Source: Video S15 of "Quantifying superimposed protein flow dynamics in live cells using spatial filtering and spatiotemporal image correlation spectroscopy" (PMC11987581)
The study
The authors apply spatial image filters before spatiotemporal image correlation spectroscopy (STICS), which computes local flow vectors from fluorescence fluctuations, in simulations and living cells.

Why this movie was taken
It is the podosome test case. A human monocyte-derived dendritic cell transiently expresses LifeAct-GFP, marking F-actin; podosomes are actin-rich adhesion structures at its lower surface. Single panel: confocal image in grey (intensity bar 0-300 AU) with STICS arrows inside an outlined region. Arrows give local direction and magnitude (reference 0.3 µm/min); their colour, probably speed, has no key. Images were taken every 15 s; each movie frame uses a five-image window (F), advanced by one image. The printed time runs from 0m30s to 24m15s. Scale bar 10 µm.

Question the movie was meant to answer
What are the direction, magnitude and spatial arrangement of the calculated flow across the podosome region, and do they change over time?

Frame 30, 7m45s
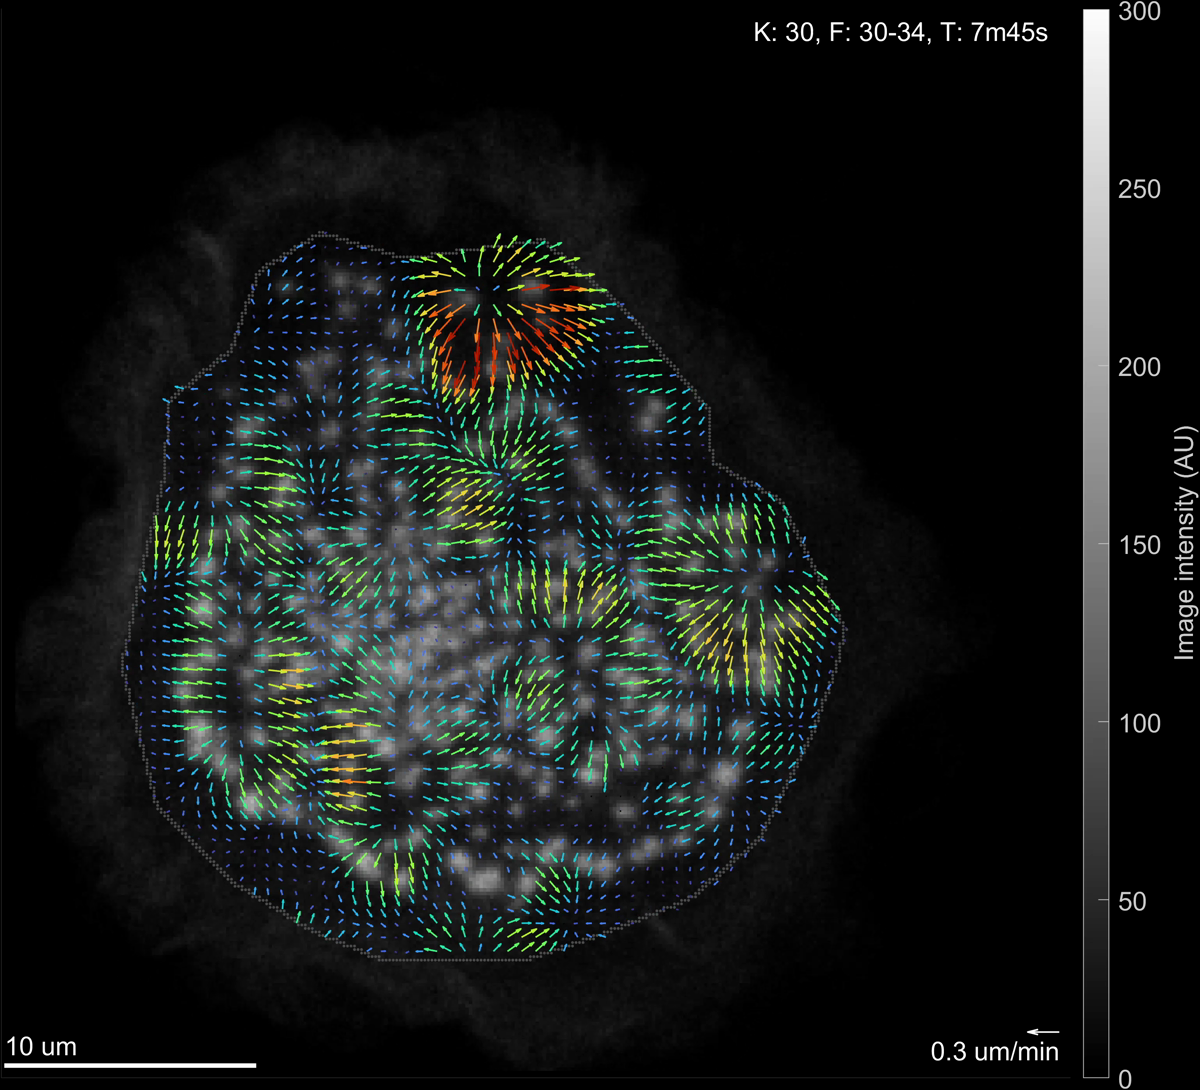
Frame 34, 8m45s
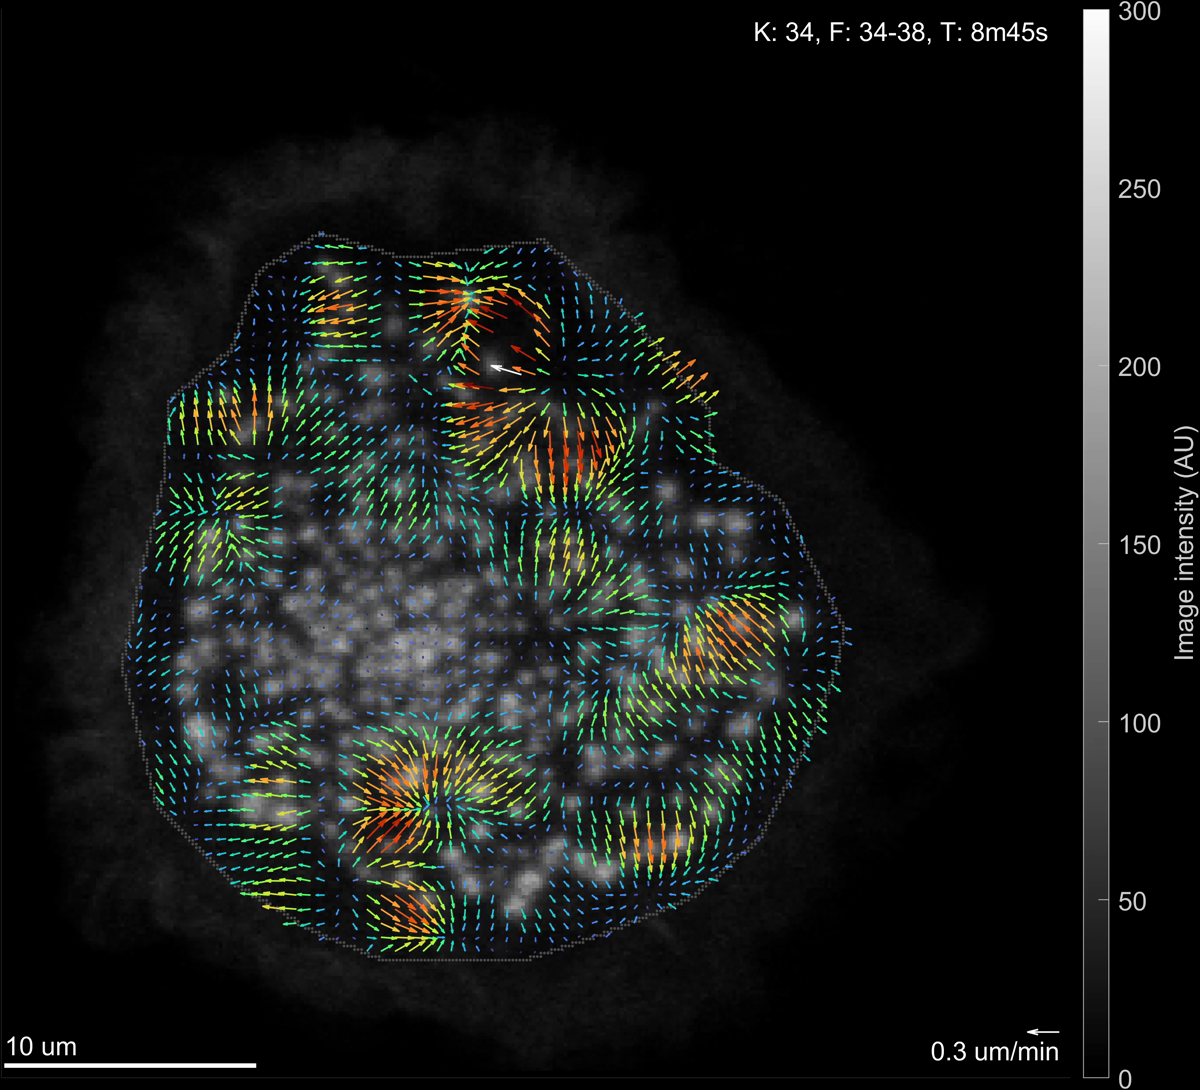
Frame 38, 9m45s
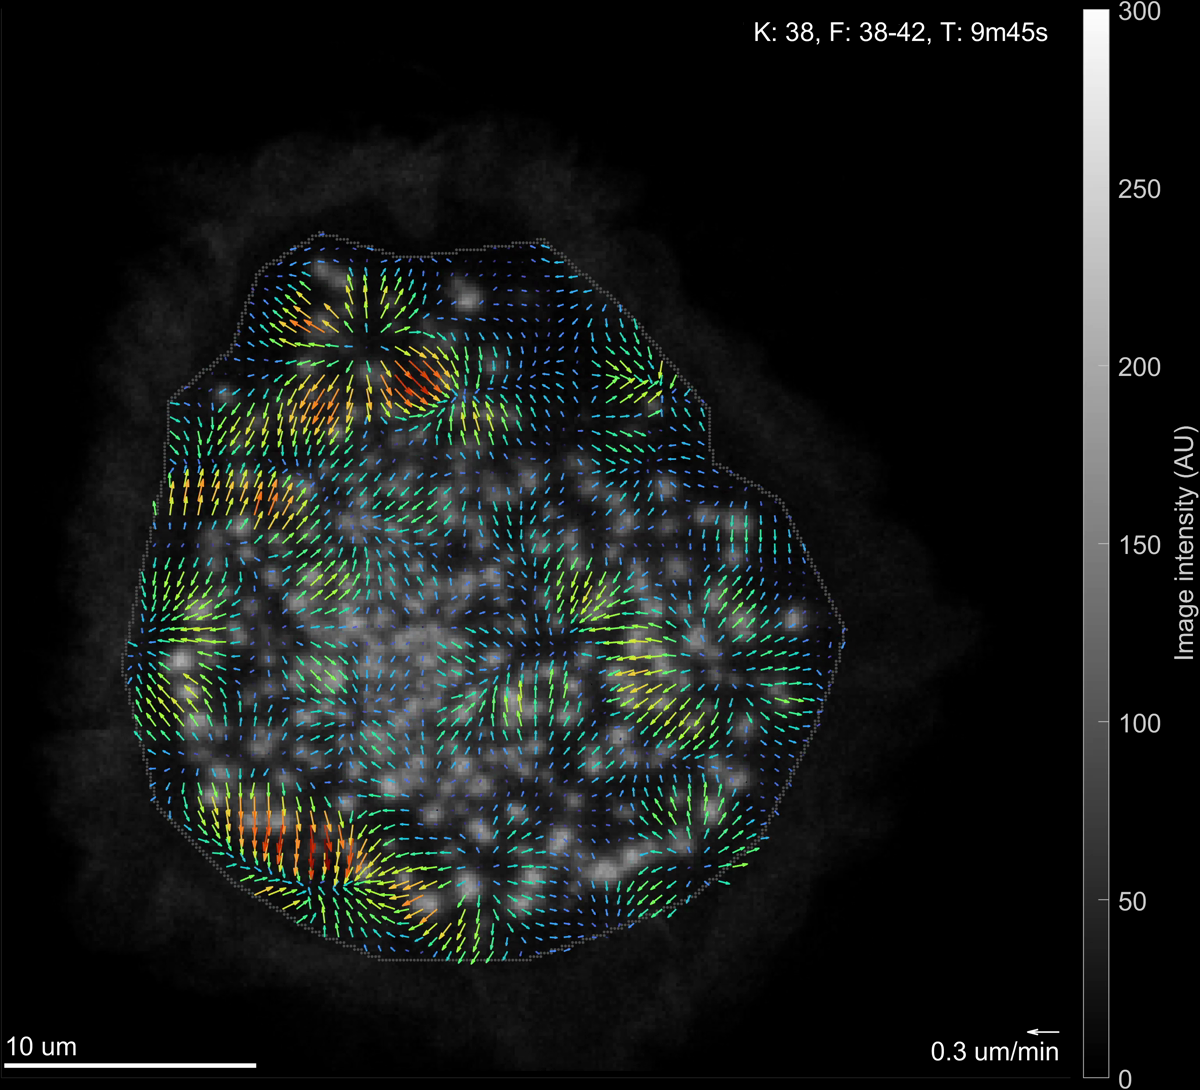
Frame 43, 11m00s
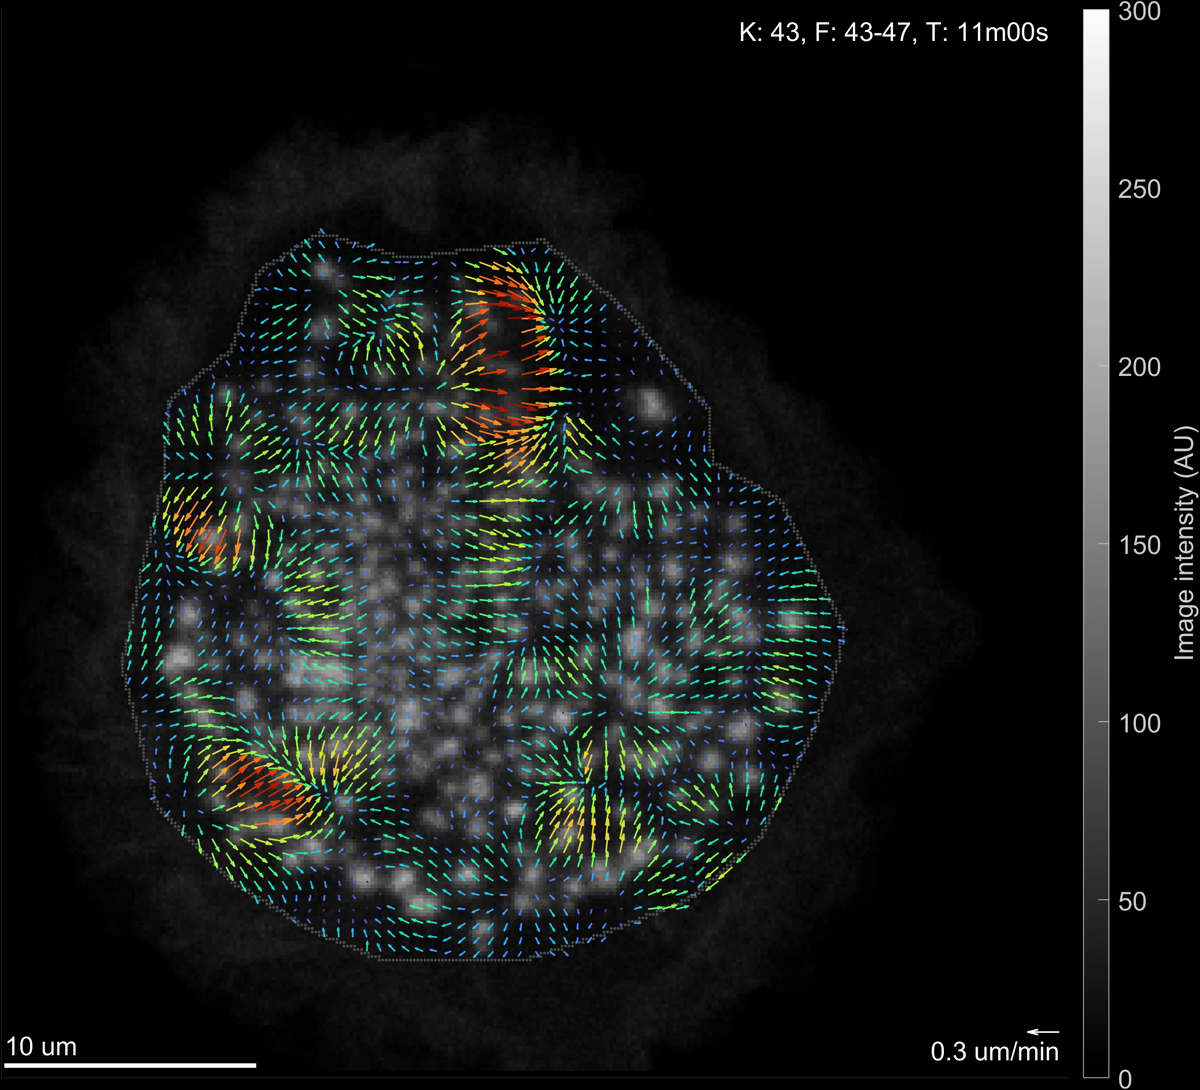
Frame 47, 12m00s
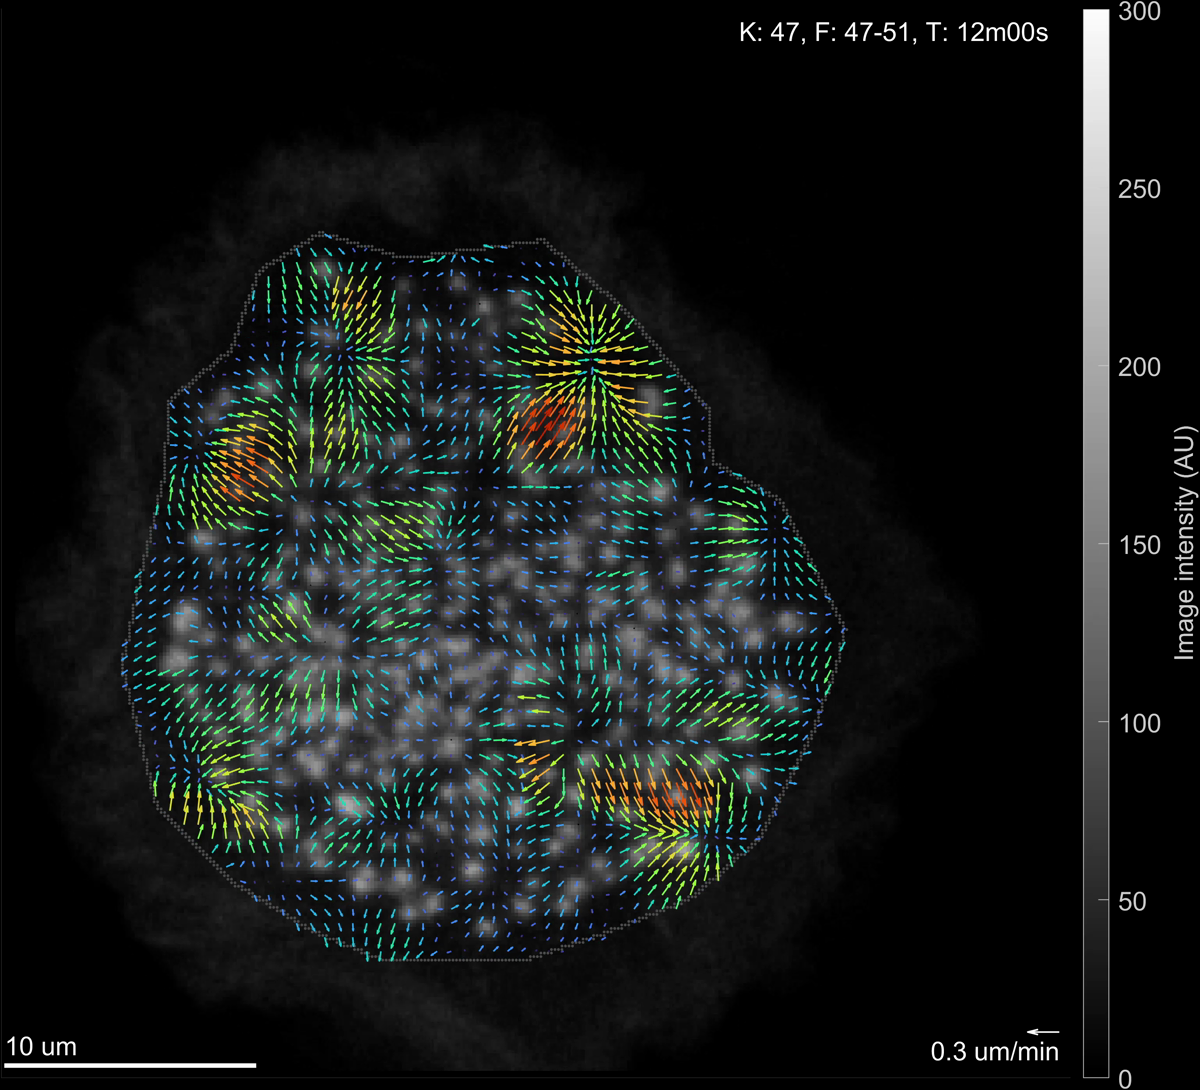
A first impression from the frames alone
The dense cloud disperses once and does not regain its earlier density. Seen: a compact cloud of crowded cores with diffuse F-actin between them lasts to about 8m45s with only small dips, opens into a column of separate cores by 11m00s and is no longer dominant at 12m00s; later refilling is broader and weaker. Its still interior shows ordered outward vectors as it opens. The rest of the cluster kept its brightness, which argues against simple bleaching. Inference: a local nucleating, adhesive or contractile organisation may have been lost, a slower change of state on top of the minute-scale turnover.

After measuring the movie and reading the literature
Bright central actin patch fades, not uniquely
In the one dendritic cell filmed, the brightest patch of its podosome field lost just under a third of the light between its actin dots over a few minutes and then stayed mostly dimmer, but another patch in the same cell faded by as large a fraction at a different time, and the movie cannot show what was lost.

What decides cause here, a focus or membrane reference, other markers and more cells, is absent. This is one event in one cell.

The movie shows a dendritic cell with some 200 detectable podosomes. The first reader saw its bright central cloud disperse once between frames 34 and 47. Arrows cover the cell in this file, so I measured the arrow-free original.

The fading is real. Light between the cores in the cloud fell from 72 to 51 units between images 21-34 and 47-52, while the rest of the cluster stayed near 33. The ratio of cloud to rest went from 2.13 to 1.55, and the fall held when the cloud was outlined on images not used to test it. Beyond 5 um from the cloud's centre nothing changed, so uniform bleaching is not the reason.

Three results count against reading it as a unique change of state. First, fractional changes of similar size happen elsewhere: over all times, 2 of 4 non-overlapping control patches reached 80% of it, and a patch on the right faded by a slightly larger fraction at another time, although the cloud lost more in absolute units and lies deeper in the cluster. Second, the early record dips below later peaks, the haze was falling by image 10 and partly returned near image 55, and the same place is still the brightest late in the movie. Third, although a stationary process does not produce the shift, a random walk does easily (P=0.40), and a step is not preferred for the mean or core ratios once autocorrelation is allowed for.

The cores did not scatter: a fit that recovered synthetic expansion found no more spreading in the window than outside it. Core width and contrast held steady, against simple defocus. Whether unresolved cores thinned or diffuse actin was lost cannot be told, because counting saturates in crowded simulated fields. Haze from the cell body remains possible. Arrows around the cloud are mixed at frames 36-40 and diverge only at 42-46.

The podosome movies seen appear to show the same cell, so repetition cannot be tested. The paper shows the bright patch in Figure 2 without comment, and Figures 1 and 5 treat short waves. The nearest published result I opened is a model with dendritic-cell data in which central podosomes depolymerise and feed their neighbours; only the persistence here differs.

The original-image movies print a 10 s interval and the Methods 15 s, so the 15-image fade lasted 2.5 or 3.75 min.

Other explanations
1. Out-of-focus or cytosolic light from a thick cell body that changed shape (about 25%). FOR: patch about 2.8 um from the cluster centroid; loss is a smooth pedestal with unchanged core contrast and width (0.48 to 0.49 um). AGAINST: hump only about 3 um in half-width; crowded cores seen in it. Deciding test, a z-stack or membrane marker, cannot be run.
2. A distinct loss of local organisation, a change of state (about 7%). FOR: sigmoid time course of the inter-core ratio, depth, persistence. AGAINST: comparable fractional changes elsewhere, partial return, random-walk result, no step preferred for core ratio.
3. Focus loss or lifting of the centre (about 5%). AGAINST: core width, contrast and rim signal steady. No z reference.
4. Lateral scattering of cores (about 2%). AGAINST: expansion in the window no greater than outside it and about 2% in total, against a 29% loss; controls passed. Merging of unresolved cores could hide some motion.
5. Bleaching, scaling or overlay (about 1%). AGAINST: local loss in the arrow-free file.
Not separable within the best reading: thinning of unresolved cores versus loss of diffuse actin.

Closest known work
Nearest: PMC10202956 (opened passages), a model with DC data in which tall central podosomes depolymerise and the released actin feeds neighbours, giving radial waves. Same: central dimming with outward spread. Differs: oscillatory; here the patch stayed mostly dimmer for about 50 images.
PMC5062568 (opened passages): LifeAct DC clusters by STICS; clusters begin centrally and spread outward after nocodazole washout; moving clusters form in front and dissolve behind; clusters called relatively stable over 2.5 min. Differs: no spontaneous lasting fade of a dense centre in the passages read.
PMC6113363 (opened passages): dense filaments between podosomes that disappear after actin inhibition. Differs: fixed, drug-treated cells.
By abstract in search only: PMC6858452 (inter-podosomal filaments crosslinked by myosin IIA), PMC5765046 (rosette fission).
Left as new: only the persistence of one central fade in one unperturbed cell.

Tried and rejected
Claim that nowhere else changes as much: true only for the fixed early/late split; withdrawn after scanning all times. Core counting as a test of thinning: rejected, detector saturates. My Gaussian-filtered STICS ring flow: noisy, no valid control, ring mean slightly inward in 34-47 (-0.41 +/- 0.18 um/min), against the reader but not relied on. First core-displacement estimator: quantised to zero; replaced by a sub-pixel fit that passed its controls. Maximum-haze tracking: jumps late, used only for early decline and the image-55 return. view_frames on other17 failed; contact sheet used.

